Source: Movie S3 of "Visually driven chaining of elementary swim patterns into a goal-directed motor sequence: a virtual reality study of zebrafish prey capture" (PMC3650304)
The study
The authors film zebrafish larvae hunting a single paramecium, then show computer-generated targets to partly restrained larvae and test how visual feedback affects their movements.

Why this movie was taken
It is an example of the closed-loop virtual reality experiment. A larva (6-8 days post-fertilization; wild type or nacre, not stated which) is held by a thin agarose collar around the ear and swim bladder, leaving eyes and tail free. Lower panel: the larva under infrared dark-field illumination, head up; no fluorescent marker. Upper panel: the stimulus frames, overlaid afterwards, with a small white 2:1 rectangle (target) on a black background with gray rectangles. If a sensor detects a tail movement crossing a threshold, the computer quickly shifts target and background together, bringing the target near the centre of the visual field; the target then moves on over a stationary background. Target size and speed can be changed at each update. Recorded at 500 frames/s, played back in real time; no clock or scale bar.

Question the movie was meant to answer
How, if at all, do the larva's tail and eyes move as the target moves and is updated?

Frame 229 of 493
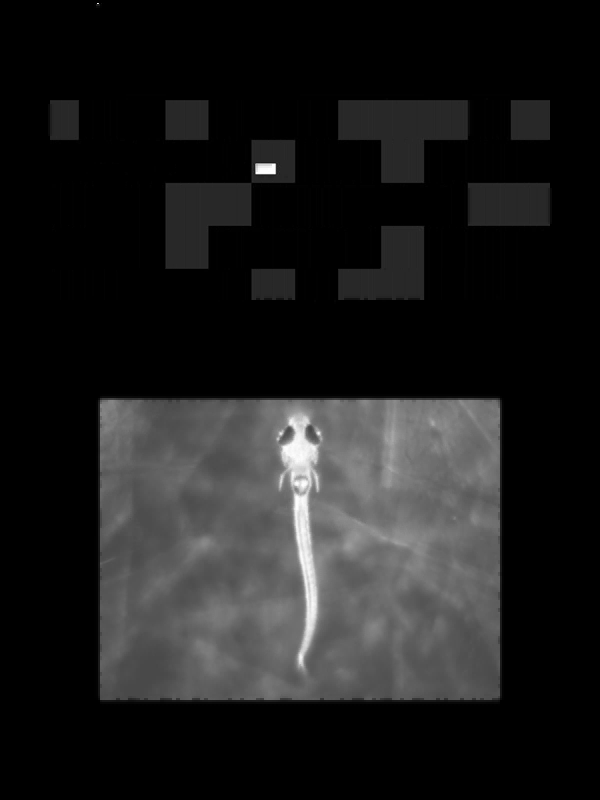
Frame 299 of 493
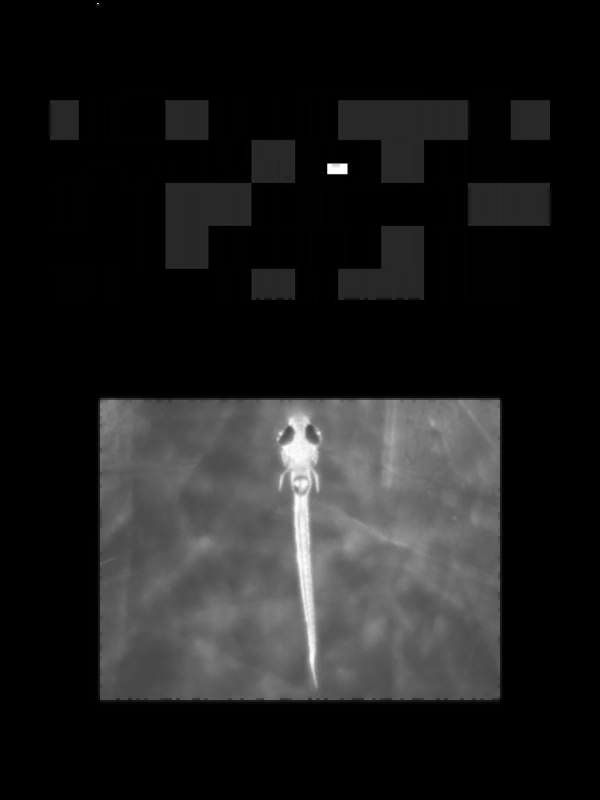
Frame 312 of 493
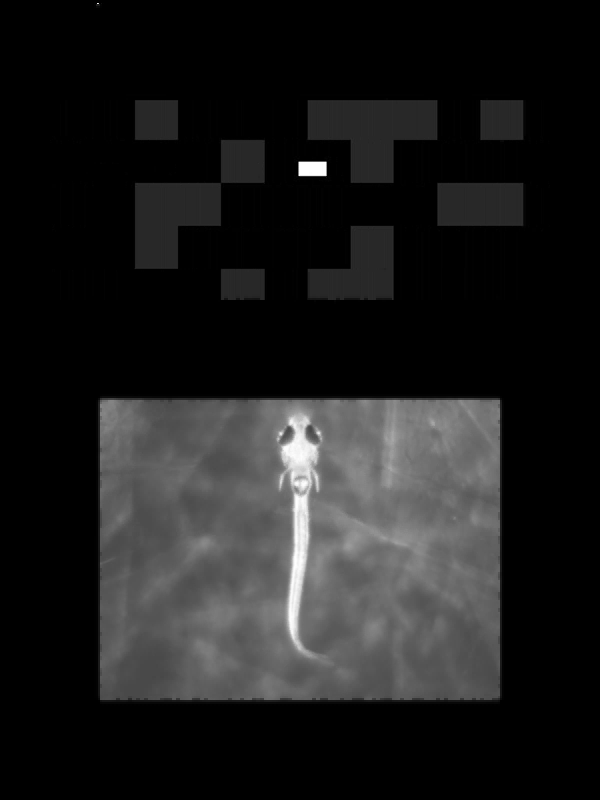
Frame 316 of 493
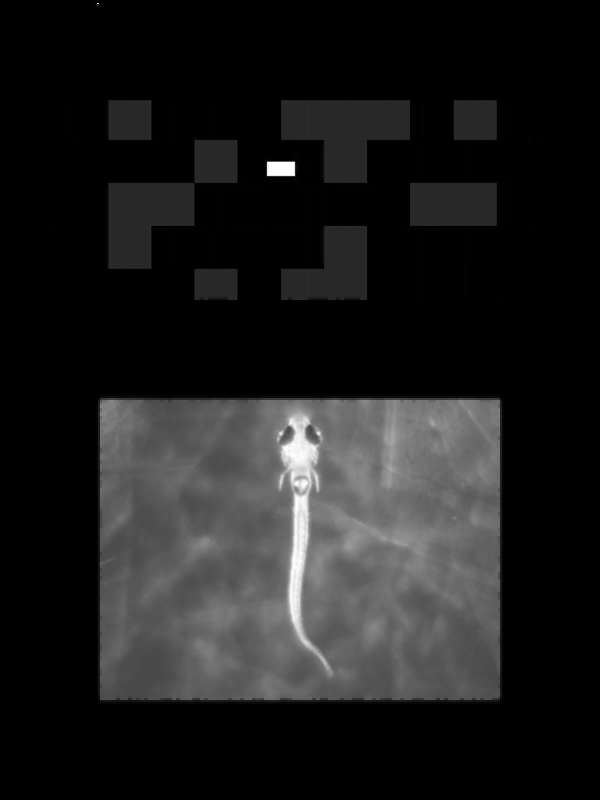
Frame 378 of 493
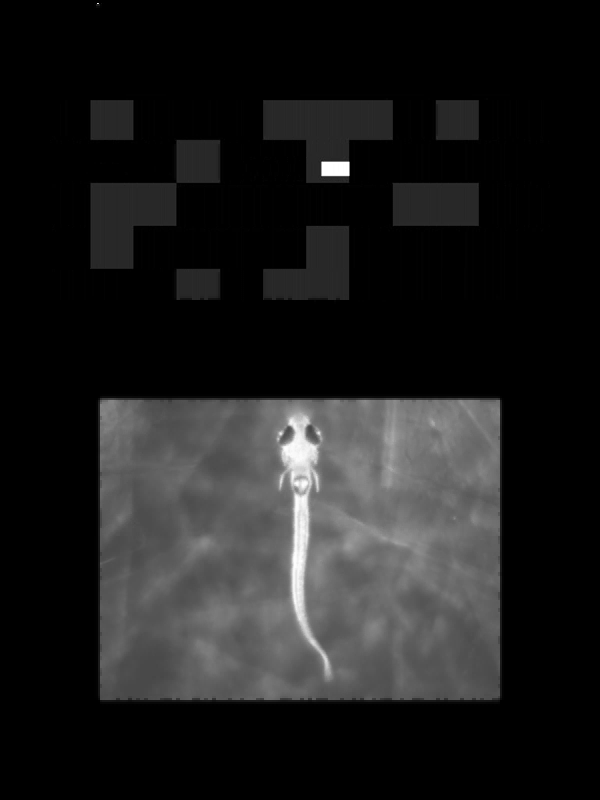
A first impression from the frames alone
Bouts 3 to 5 start when the target's leading edge reaches nearly the same eccentricity, so the shortening rests may be a positional trigger crossed sooner by a faster target. Seen: after each update the target restarts from nearly the same place and drifts the same way. It drifts faster each time, roughly 1 : 1.4 : 1.75 : 2.5 : 3 over the five post-update drifts by my reading of the sheets. At the starts of the third, fourth and fifth bouts (about frames 301, 376 and 426) its leading edge lies close to one position, about one tenth of the panel width past the larva's midline. Inference: once converged, the larva may launch a turn when the prey's leading edge leaves a frontal zone. The shorter rests would then follow from target speed and size, with no need for rising motivation or a changing refractory period. Two exceptions are informative. In the first rest, before strong convergence and with a smaller, slower target, this position was passed around frame 155, about 50 frames before the turn. In the last rest it was passed around frame 472 and no turn followed by frame 493, so another gate must exist.

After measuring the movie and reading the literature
Do hunting larvae launch at one prey angle?
In one virtual hunt by one zebrafish larva, three of the five rests ended when the front edge of the drifting target reached almost the same angle, but the other two rests, a free hunt and the paper's own group data argue against a sharp position trigger.

The test that would decide this, changing target speed alone in hunting larvae, was not done in the paper and cannot be done here. Two rests in the movie also break the proposed rule.

A tethered larva hunts a rectangle on a screen. Each swim makes the computer swing the target to just left of straight ahead, from where it drifts right, larger and faster each time. The first reader saw that swims three to five begin when its front edge reaches nearly the same place and proposed a positional trigger.

The observation is right, for 3 of 4 launches in one larva. At bouts 3, 4 and 5 the leading edge is 47.1, 45.4 and 44.7 px right of centre, about 12 degrees, while the centre falls from 36.9 to 24.7 px and the time since update from 72 to 33 frames. Onset criteria change this little. The first rest outlasts the crossing by 55 frames; in the last, 21 frames pass with no swim.

The sharp trigger is weaker. The match exists only at zero delay: ten frames before onset the edges differ by 11 px, twenty frames before by 20 px, so no single retinal position was decisive unless the larva extrapolates. Chance gives some such match 2-6% of the time when any three launches and four variables are allowed, so coincidence is possible but not clearly enough. The paper's third and fourth swims start from near 0 to 24-30 degrees (Figure 5G), and second swims come later, not sooner, after updates to +5 or +10 degrees (Figure 6D). Neither is decisive: 5G pools conditions and is not an edge measure, and 6D concerns second swims. The one free hunt shows prey 5 to 23 degrees off axis before its last six bouts.

The reader's broader point, that larger and faster targets shorten rests, is in the paper. Without those increases rests shorten little (Figure 5F); a larger, faster second target cuts reaction time from 622 to 318 ms. Size and speed were changed together, and a role for motivation is not excluded by this movie. Figure 5D almost certainly plots this same sequence.

Integrated position error, the fly rule, fails here: the integral halves across the three bouts. The nearest other fish result found hunts starting with prey nearly ahead, without significant dependence on speed.

What is left as new is a three-launch coincidence of the leading edge. A predictive edge rule remains possible but unlikely.

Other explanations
1. Sharp leading-edge trigger at about 12 deg once converged (15%). For: 3 of 3 launches from bout 3 on; group mean reaction time times speed gives 12.4 and 9.5 deg of travel, the right order (arithmetic on). Against: the last rest (same converged stretch, no launch in 21 frames past the angle), Figure 5G scatter, Figure 6D overshoot, free hunt. Also the match holds only at zero delay: edges spread 10.9 px ten frames before onset and 20.0 px twenty frames before; any real visual delay breaks it.
2. Predictive trigger, the extrapolated edge reaching a fixed angle at onset (8%). For: explains zero delay; larvae use prey velocity for bout size (PMC6930116). Against: same exceptions and scatter. Not separately tested.
3. Integrated position error, as in fly bar tracking (2%). Against: leading-edge integral from midline to launch 1103, 798, 550 px-frames, not constant.
4. Motivation, clock or shrinking refractory period (10%). For: rests shorten steadily. Against: Figure 5F shows little shortening without size/speed updates, though about 20% remains. This movie alone cannot exclude it.
5. Display artefact or coupling: rejected. Tail motion precedes target translation by 7-9 frames at all 5 updates.

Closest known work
Nearest: PMC3650304 (source, opened). Same sequence; attributes shorter rests to target size/speed and update position. Left as new: only that the leading edge is nearly constant at 3 launches.
PMC4386024 (opened, passages): tethered larvae start hunts most often with the spot nearly ahead (median -5.56 deg), target position not significantly different for slow and fast spots (p = 0.06). Same: position-linked launch. Differs: first convergent saccade, not later bouts; I saw no edge analysis in the passages.
PMC6930116 (opened, passages): prey position and velocity set bout direction and size; not launch time in the passages read.
PMC10115446 (opened, passages; reports Mongeau and Frye 2017): fly saccades triggered by integrated position error; not constant here.
PMC6964921 (opened, passages): human catch-up saccades triggered by predicted position error; parallel only.
PMC5034285, PMC4281881, PMC6557330, PMC6783268: seen in searches, not opened.

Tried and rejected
Centre, trailing edge, displacement, elapsed time and integrated position as the constant quantity: all vary more, though displacement is equal for 2 of the 3. Lags of 5-30 frames: match degrades steadily. Onset threshold and +-1 frame error: match survives, range at worst 5.5 px. Chance simulations assume independent rests around the observed means. Movie S4 as replicate: duplicate. Two early tail trackers read wrong image rows; replaced in a check. Time base: two estimates disagree, unresolved.

